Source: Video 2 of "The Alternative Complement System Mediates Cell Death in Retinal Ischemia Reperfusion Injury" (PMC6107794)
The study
The authors use a mouse model of retinal ischemia reperfusion injury. In anaesthetised mice about 8 to 9 weeks old, a needle joined to a raised saline reservoir is placed in the anterior chamber of the left eye. Raising the reservoir raises the intraocular pressure, intended to cause ischemia, for 45 min; the needle is then withdrawn. They study the role of the complement system in the injury.

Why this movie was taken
It is part of checking the surgical model directly. It is a live fluorescein angiography view of the back of one eye (fundus), taken with a Micron III retinal microscope after intraperitoneal fluorescein sodium. Green is fluorescein carried in the blood, so it marks blood vessels. Single panel; the recording goes from the normal perfusion phase into the phase labelled "Ischemia" in the frames. Strain of this animal, frame interval and scale are not stated; no clock is printed.

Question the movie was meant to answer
What, if anything, happens to the fluorescein signal and blood flow in the eye when the pressure is raised?

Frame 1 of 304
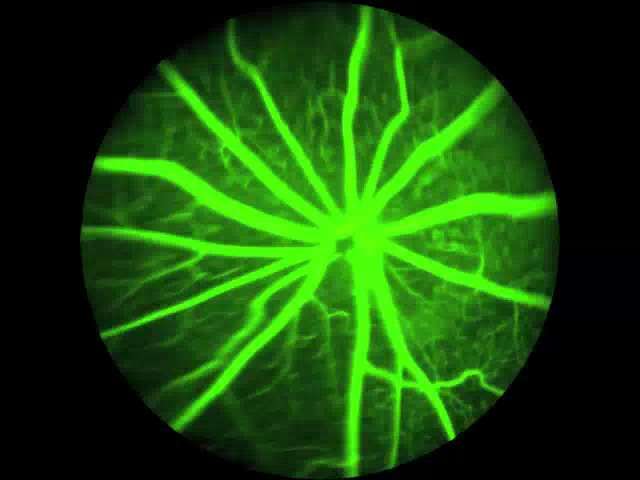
The mouse inner retina is fed by the central retinal artery, which enters at the optic disc and splits into arterioles that radiate outward. These arterioles supply capillary beds, which drain into veins running back to the disc. In most C57BL/6J mice, arteries and veins alternate around it, and veins tend to be wider and straighter (PMC9790633). Width alone is an unsafe guide here. In the companion reperfusion recording of this eye, the two broad trunks on either side of the disc and several slim ones recover late, so they are probably veins, while the diagonal upper trunks, nearly as broad, refill earlier and are probably arterioles. Photoreceptors depend largely on the choroid, a separate circulation behind the pigment epithelium.

Blood enters the eye only while arterial pressure exceeds intraocular pressure, which also sets the effective back-pressure on the retinal veins. Raising the saline reservoir will narrow that gap, and the experiment asks whether flow slows or stops.

For now the retina is perfused: fluorescein fills every major trunk from the disc to the edge of the view, along with side branches and patches of fine capillary mesh between them. Dye in arterioles, capillaries and veins alike means that blood has carried it through the whole circuit. The vessel edges stay sharp, with no obvious pooling outside them, so the blood–retina barrier appears largely intact. The diffuse glow between vessels probably comes from choroidal dye and out-of-focus deeper capillaries. A single frame shows filling rather than flow speed, so this serves as the baseline.

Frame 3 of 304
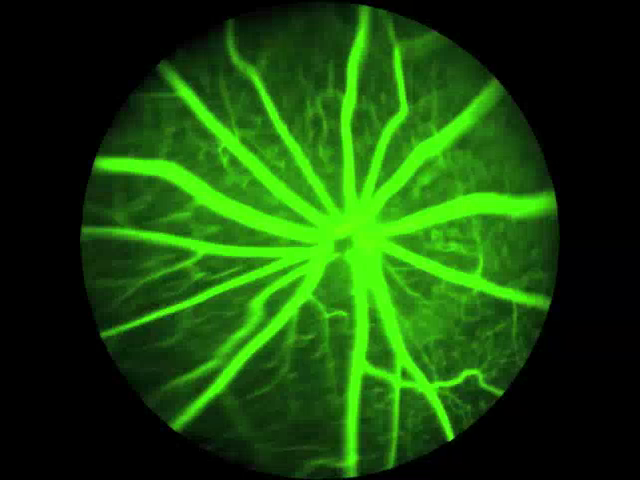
The retinal circulation holds its baseline: arterioles, veins and the capillary patches between them stay as full of fluorescein as before, and no trunk narrows or empties. The vessels shift very slightly together, more likely from breathing or heartbeat moving the eye than from a change in vessel calibre.

This steadiness does not measure flow. Fluorescein given into the peritoneum enters the blood gradually and recirculates, so arterial and venous plasma come to carry similar amounts, and moving blood no longer shows a travelling dye front. If flow merely stopped, trapped dye could keep the vessels bright for a while. Clear dimming would be expected if pressure squeezed blood out of the vessels and kept fresh blood from refilling them. The large trunks look saturated, so the fine capillaries and the background glow may reveal an early loss of filling sooner.

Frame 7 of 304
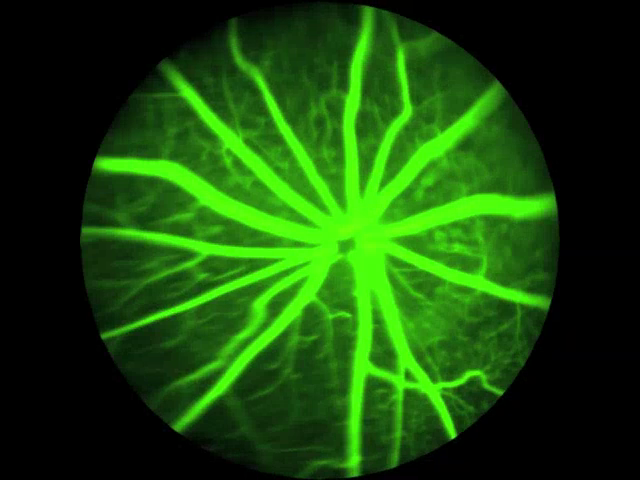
The retinal circulation stays filled and remains at its normal-perfusion baseline. Fluorescein persists in the fine capillary loops between the trunks and in the background glow, the two places where an early loss of filling would be easiest to see. The arterioles and veins also show no loss of calibre toward the disc, although the saturated signal there would hide a small change.

The whole vascular tree shifts sideways between the last frames, keeping its branching pattern, so the eye probably moved with a breath or a small disturbance of the head or needle. The capillaries look marginally softer after that shift, which is better explained by motion or focus than by emptying, because their paths can still be traced. Flow speed remains unmeasured, but vessel filling is unchanged.

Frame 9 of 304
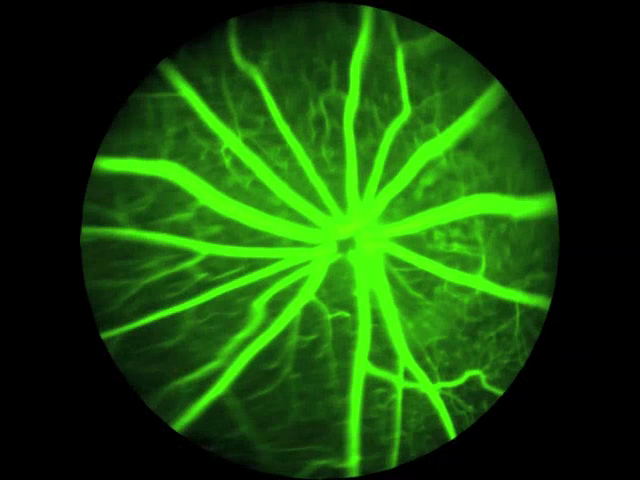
The retinal circulation remains filled, and the fine capillaries beside the upper trunks and below the disc are slightly crisper again, following the same loops as before. That recovery supports the earlier reading that their brief softening came from eye motion or focus: capillaries that were losing their blood would not be expected to regain the same detail so quickly without any change in the vessels feeding and draining them.

The arterioles and veins keep their calibre and fluorescein content through the disc, and the glow between them is unchanged. The vascular bed therefore shows no visible collapse or emptying, and nothing in these frames shows that the pressure in the eye has been raised yet. How fast blood is moving through the vessels still cannot be read from dye filling alone.

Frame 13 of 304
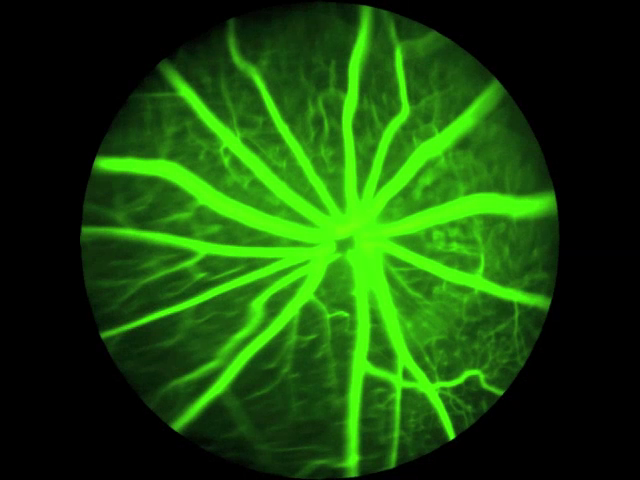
The retinal circulation stays filled through this interval, with no sign of vessel narrowing or emptying. Fluorescein still reaches the fine loops beside the upper trunks and the capillary mesh at the periphery, and these look, if anything, slightly more distinct. The arterioles and veins keep their calibre to the disc. The capillaries regained detail without any change in the trunks, and the whole tree shifted only slightly, so a small change in focus or eye position, helped by the video settling after its coarse first frames, explains this better than recruitment of new capillaries.

Nothing visible shows that the reservoir has been lifted, and no "Ischemia" label has appeared. This is best read as a stable normal-perfusion baseline, not as resistance to a pressure challenge.

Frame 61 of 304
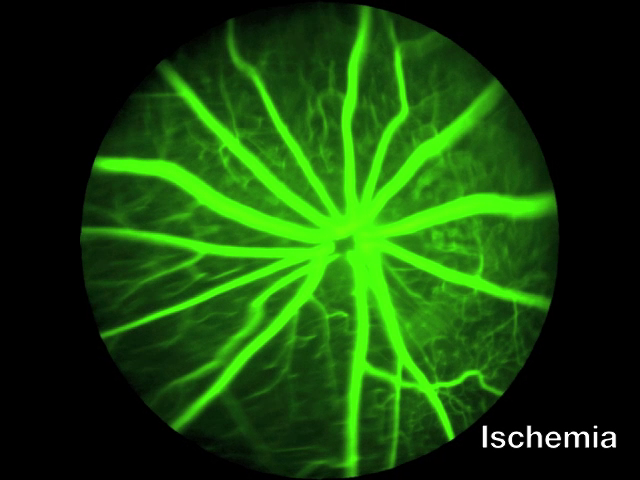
The eye has entered the phase the authors label "Ischemia", and its fluorescein signal has just begun to fall. The signal held steady, even rising slightly, while the label appeared between about frames 34 and 46. From about frame 55 it drops, and by now it is roughly 8–9% below baseline. The loss is shared: glow beside the disc, glow farther out and the unsaturated ends of trunks dim by similar amounts.

Rising intraocular pressure would narrow the pressure difference holding thin-walled veins and capillaries open, so blood, and its dye, could leave faster than arteries replace it. That would be expected to affect some vessels before others. An equal, simultaneous dimming of retinal trunks and background also fits less light reaching or leaving the eye.

The trunks look marginally slimmer and the two below the disc separate more clearly, but their profiles are unchanged once the general dimming is allowed for. This is less glare around saturated vessels, with no narrowing shown. The vascular tree remains filled from disc to periphery, and fine loops remain traceable. Flow may already have slowed with dye trapped inside, which dye brightness cannot show.

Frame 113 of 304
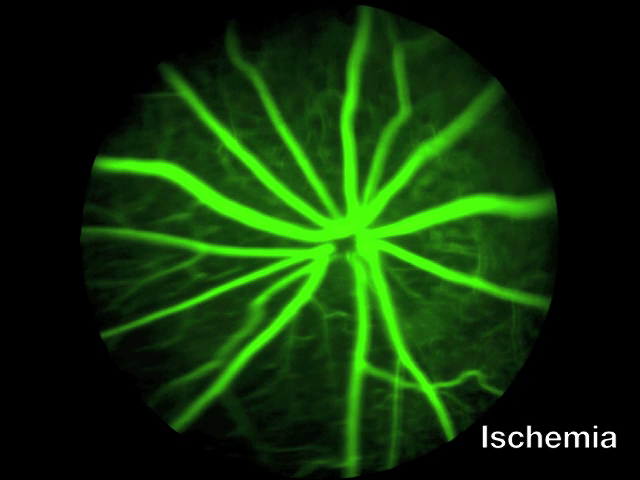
The eye loses fluorescein signal through most of this interval, down to about 58% of baseline, though its vessels have not collapsed. The decline persists across many eye movements, so it is lasting. It is also nearly even: unsaturated ends of arterioles and veins dim by about the same proportion as the glow between them, and fine loops fade without disappearing.

The largest trunks on either side of the disc stay bright while the outer part of a broad upper trunk and its slender, kinked neighbour dim. This follows from saturation, because the widest vessels began furthest above the recording limit. Allowing for the common dimming, the trunks keep their width, so reduced glare alone can separate the strands below the disc.

Pressure squeezing blood out of the choroid and thin-walled vessels would probably darken different beds by different amounts and thin some vessels first. An even fall points more simply to less excitation or collected light, although an equal loss of dye everywhere cannot be excluded. Flow itself remains unmeasured.

Capillary loops were still traceable moments earlier and blurred abruptly along with the trunk edges during an eye movement, so their faintness now is mostly blur, not sudden capillary closure.

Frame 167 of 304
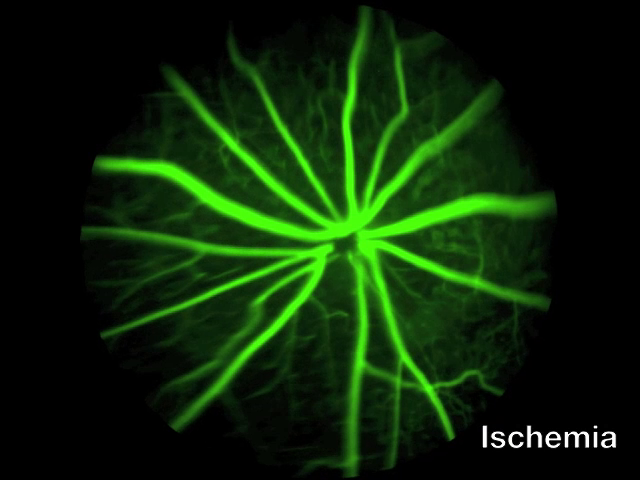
The eye loses a further share of its fluorescein signal, to a little over 40% of baseline, but its retinal capillaries have not emptied. The fall pauses between about frames 126 and 146, drops again with an eye movement near frame 147, and levels off by about frame 158. Fine loops above the disc and the branching mesh beside the lower side vessel are clearly traceable at sharp moments. Their return confirms that the earlier faintness was mostly blur, and it argues against a badly clouded cornea.

The loss is not confined to the background. Retinal trunk ends, capillaries, disc surroundings and the glow between vessels fade together, so the choroid cannot be singled out as the layer losing blood. The trunks look slimmer only because they now saturate less; allowing for the common dimming, none shows clear narrowing. The field edge has darkened most, where the signal was already weakest.

Pressure could be squeezing blood from every layer at once, but less light through a displaced eye or changed optics explains such an even fall more simply. Retained dye fits perfusion, slow flow or stalled blood, so ischemia is not demonstrated by filling alone.

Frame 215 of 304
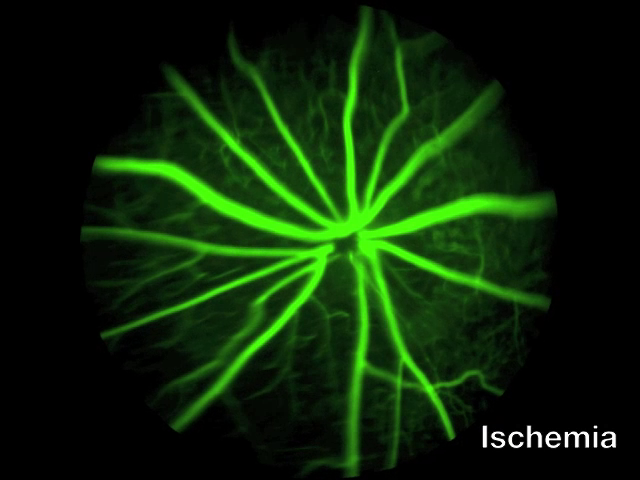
The eye holds its state over this interval, with no further loss of fluorescein: the glow between vessels stays at about 40% of baseline. The retinal trunks stay filled from disc to periphery, and the fine loops above the disc and the mesh beside the lower side vessel remain traceable. Whatever lowered the signal has stopped acting or reached a balance.

The whole vascular tree jumps sideways and drifts back repeatedly, probably with breathing, which says nothing about retinal flow. In monkeys, pulsation of the central retinal artery appeared as flow resumed, when eye pressure was thought to lie between diastolic and systolic arterial pressure (PMC7536233). No such calibre change is visible here, although saturation could hide a small one. The frames therefore give no sign of arterial collapse, but normal flow, slow flow and stalled, dye-filled blood still look alike.

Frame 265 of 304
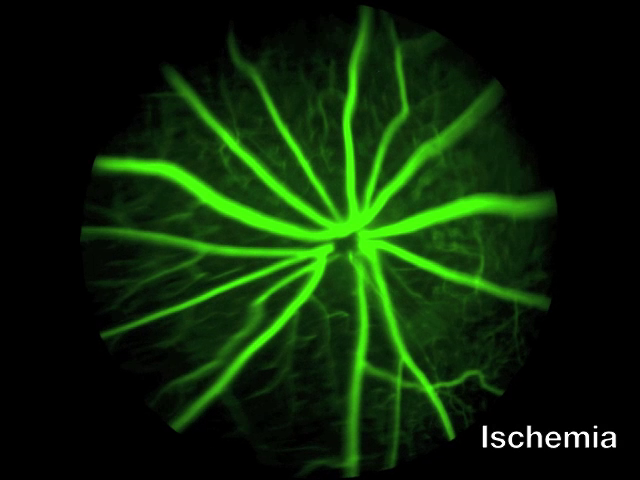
The retinal circulation has held steady, with no further loss of dye beyond frame-to-frame flicker. The trunks show no change of calibre at the disc, and the same fine loops and side mesh remain filled. These dim capillaries are more informative than the saturated trunks, and their persistence shows that the pressure has not emptied the retinal bed.

The earlier fade has levelled off in retinal vessels and background alike. Pressure and vessel volume may have reached a new balance, but nothing assigns the loss to the choroid or deeper layers. A one-time drop in illumination or light collection would give the same shared plateau, whereas continuous bleaching fits less well.

The steady calibre does not prove that arterial inflow continues. Mouse heartbeats are fast enough for the sampled frames to miss a pulse, and stalled blood could leave the vessels filled. The eye may be underperfused, but these frames show neither vessel collapse nor complete arrest of flow.

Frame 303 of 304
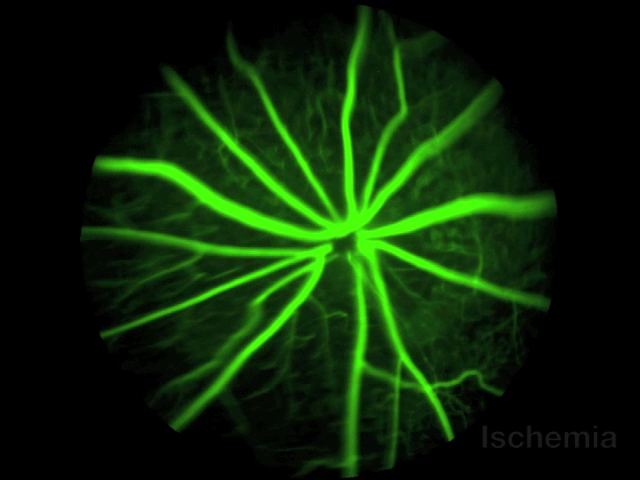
The retinal circulation ends the recording still filled, with no visible change over this interval. Arterioles, veins, fine loops above the disc and the side mesh all keep their dye, and the small shifts of the whole tree come and go, probably with breathing. The fading "Ischemia" label is an edit and does not mark the start of reperfusion.

Across the movie, the lasting change is a nearly even dimming of retinal vessels and the glow between them. It could reflect less light or a general loss of dye, and it does not single out reduced choroidal filling. The choriocapillaris is normally leaky to fluorescein, so some of the remaining glow may be dye already in choroidal tissue. Retinal vessels normally retain it, and the lack of spreading haze gives no sign that their barrier has failed.

That tight barrier would also hold dye inside stalled vessels. Raised pressure has therefore not visibly emptied the retinal bed, but whether blood is still moving, and so how ischemic the retina is, remains unresolved.

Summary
The mouse inner retina is fed by arterioles radiating from the optic disc and drained by veins returning there, while the choroid supplies the photoreceptors separately. Blood enters only while arterial pressure exceeds eye pressure. At frames 1–13, fluorescein filled trunks, capillaries and background, with no obvious leakage.

The "Ischemia" label appears at about frames 34–46. Fluorescein signal begins to fall at about frame 55, reaches 58% of baseline by frame 113, and drops again near frame 147. It levels off at about 40% by frame 158 and stays there to the end. Retinal trunk ends, capillaries and glow dim by similar proportions. Allowing for this common dimming, the trunks keep their width, the disc its appearance and the capillary loops their paths.

Rising pressure could have squeezed out dye-filled blood from every layer, but such an even loss is not what selective collapse of veins, capillaries or choroid predicts. Less light reaching or leaving the eye is a simpler explanation. No clock is printed, so durations are unknown.

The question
The movie answers it only partly. During the "Ischemia" phase, fluorescein signal falls across the whole eye and stays low; frames 50 and 215 show this best. The retinal vessels neither empty nor visibly narrow. Flow was never visible directly, because dye already filled the whole circuit, so trapped blood and slow flow look alike. The movie is compatible with impaired perfusion but does not demonstrate it, and has no pressure reading or constant-pressure control.

The companion recordings say more. In the colour fundus movie, the disc blanches and several vessels pale within about 10–30 frames of the label appearing. The reperfusion angiogram of this same eye opens with several trunks, arterioles especially, dimmer and thinner, one about half its former width. Then some trunks refill before others, as blood returning through arterioles before veins would do. Those changes are selective, as real loss of flow should be. In rats, total retinal blood flow falls significantly once eye pressure exceeds 30 mmHg (PMC5839563).

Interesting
The fade is nearly uniform. The two broad side trunks seem spared, and the trunks below the disc seem to taper beside a darker disc centre, but both effects are reproduced by dimming one saturated image. I am confident of the pattern, less so of its cause. Unsaturated imaging with a fixed light reference would test it, and optical coherence tomography (OCT) angiography would show flow.

Vessel width misleads here. The reperfusion recording suggests that the broad side trunks are veins, but that some slim trunks are veins too and the broad diagonal upper trunks are arterioles. Confidence is moderate to high; an intravenous dye bolus would settle it.

The vascular tree jumps sideways and drifts back about every 12 frames, before and throughout the fade, sometimes blurring a frame. Each image is stored twice, so a cycle holds only about six distinct views. This is probably breathing and is no evidence of retinal flow. I am sure of the rhythm and moderately sure of the source. The fade starts, and later drops again, at such jumps, so a change in eye alignment may contribute. Synchronised breathing and heartbeat recordings would test the source, while tracking labelled blood cells would measure flow.

